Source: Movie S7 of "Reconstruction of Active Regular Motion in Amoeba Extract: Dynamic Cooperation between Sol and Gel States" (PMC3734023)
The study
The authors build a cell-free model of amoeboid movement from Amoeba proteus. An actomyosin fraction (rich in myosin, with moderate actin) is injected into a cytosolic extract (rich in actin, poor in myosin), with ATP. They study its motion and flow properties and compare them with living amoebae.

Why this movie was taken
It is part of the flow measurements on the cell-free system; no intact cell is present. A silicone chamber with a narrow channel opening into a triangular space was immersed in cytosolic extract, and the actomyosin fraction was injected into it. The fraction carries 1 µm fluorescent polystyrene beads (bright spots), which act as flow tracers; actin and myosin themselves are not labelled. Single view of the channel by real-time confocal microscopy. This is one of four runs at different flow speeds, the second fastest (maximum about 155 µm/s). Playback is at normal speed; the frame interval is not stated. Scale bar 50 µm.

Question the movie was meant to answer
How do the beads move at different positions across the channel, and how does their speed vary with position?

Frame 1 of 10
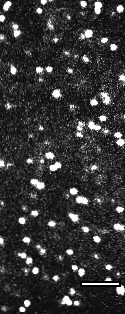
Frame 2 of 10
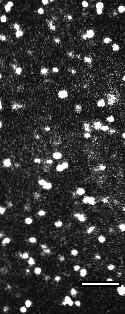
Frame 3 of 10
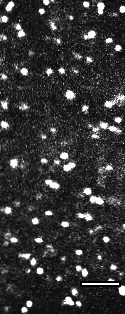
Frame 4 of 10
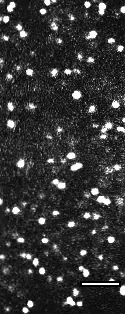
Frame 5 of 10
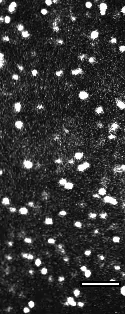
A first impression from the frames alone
The cell-free actomyosin streams as a plug between two slowly creeping margins, with the shear confined to narrow bands. Frames: beads across about 200 µm of the width advance about 9-10 µm per step, almost regardless of position. Movement then falls within about 20-45 µm to 1-3 µm per step across margin layers some 70-80 µm wide. The profile is not just a flattened parabola, because each margin is a second coherent zone with little gradient of its own. Established: shear-thinning or yielding networks give blunted profiles. Inference: the proteins alone, without a membrane, set up a sol-gel-like division that loosely resembles endoplasm sliding within ectoplasm, and the margins slip or shear very close to the wall.

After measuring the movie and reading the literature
Cell-free amoeba protein flow splits into three lanes
In a channel filled with amoeba actomyosin extract, the middle flows almost as one block, about seven times faster than two slow side layers; this is real, but it is the result the source paper itself reports and plots.

What is untested comes first. I found no run with a Newtonian fluid, depolymerised actin or no ATP in this channel, so the movie shows how the material moves, not why. The paper's inhibitor data concern motility instead.

What is seen is clear. A broad core moves together: 26 of 27 core tracks exceed 6 px per step, with a median of 7.1 px or 9.6 µm. Along the sides, 32 of 32 margin tracks move at 2.2 px or less, typically 1.0-1.1 px, with little internal gradient. Tracking and row-wise correlation agree, and synthetic beads came back as the parabola or plug they were made from. In held-out beads, a three-zone curve errs by 0.078 of maximum speed; parabolic, power-law, yield-stress and shallow-channel curves with wall slip err by 0.138-0.156, though several of those fits ran to their bounds.

Some measurements limit the reading. Band width is poorly determined. Within the bands, beads at nearly the same position travel at very different speeds, so the boundary is uneven along the channel or in depth. Wall slip cannot be judged, because no wall is visible.

The other channel runs help with cause. The core-to-margin ratio rises through four runs, from 2.7 to 4.7, 6.7 and 11.1. A gel that breaks along a surface when sheared fast would do this. But the slowest run also slightly prefers three zones, with broad edges, the advantage is smaller in the fastest run than in this one, and there is one run per speed. A pre-formed denser layer at the walls is therefore not excluded. I put rate-dependent yielding at about 0.6 and the wall-layer rival at 0.28. In the living cell, the centre moves faster than the sides, but my measurement is too coarse to show a step.

None of this is new. The abstract reports shear banding; the text describes flow split by slipping interfaces, with shear-rate thresholds. Figure 4B plots this run with its blunt core, breaks and slow outer segments, and Figure 4C shows the living amoeba. Figure S5 draws the trajectories, Figure S6 draws the reader's interpretation, and Figure S1 shows the cellular counterpart. The one feature I did not find discussed is that margins speed up about twofold while the core speeds up more than sevenfold, visible in Figure 4B. The finding is real, correctly seen, and already the paper's own result.

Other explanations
1. Two materials: a denser gel layer at the walls, formed when the injected fraction wetted the channel and mixed with extract, with a more fluid core. For: Fig 4A draws filaments along the walls; the slowest run shows a faint three-zone preference. Against: no sharp boundary in the slowest run, but that may be another preparation. About 0.28; not excluded.
2. Out-of-plane mixing. For: mixed speeds at one y, some beads dim and blurred. Against (inference): it broadens bands but does not make a flat core and flat margins (59 of 59 core and margin tracks sort by position). About 0.04 as main cause.
3. Newtonian fluid in a shallow channel. Depth is not stated; Methods say only a thin silicone sheet. A Hele-Shaw profile with slip misfits, 0.156 against 0.078, though that fit ran to a bound. About 0.03.
4. Simple yield-stress plug with wall slip: misfits, 0.147 against 0.078, because each margin is a second coherent zone. About 0.03.
5. Tracking or display artefact: two methods agree and synthetic controls are recovered. About 0.02.

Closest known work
Nearest: PMC3734023 (opened: rheology text, captions and passages around search words). Same movie, same profile, same explanation. It calls the bands slipping interfaces and fits core and margins with -d² curves; I use a three-zone curve. Nothing in the reader's finding is left as new.
F-actin shear banding (its ref 26) and amoeba cytoplasm shear thinning (refs 25, 28): originals not opened, known only through checks. Same kind of behaviour; F-actin banding is said to start at 0.1 /s or lower.
PMC6478327 (opened, passages): Physarum endoplasm treated as Poiseuille flow; no banding in those passages.
PMC4690613 (abstract only): flat streaming profile in Nitella, driven at the boundary.
PMC10422620 (abstract only): shear banding in simulated polymer solutions.

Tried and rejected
Single-zone fits (parabola, power law, Bingham, Hele-Shaw, each with slip): rejected for this movie, with the caveat that several ended at bounds or degenerate. Repeated frames or splices: none. Method bias: rejected with synthetic data. Sharp band width: not obtainable. Claim that S5 is strictly parabolic: not upheld, three-zone is slightly better. Low-speed short tracks in the S8 core are probably wrong links or out-of-plane beads; correlation profiles do not show them as the main motion. S9: at 4-frame lag, column motion is 0.25-0.5 px/frame at one side, about 0.5-1.25 in the middle and 0-0.25 at the other side; quantised, so it shows fast centre and slow sides but cannot show a step.

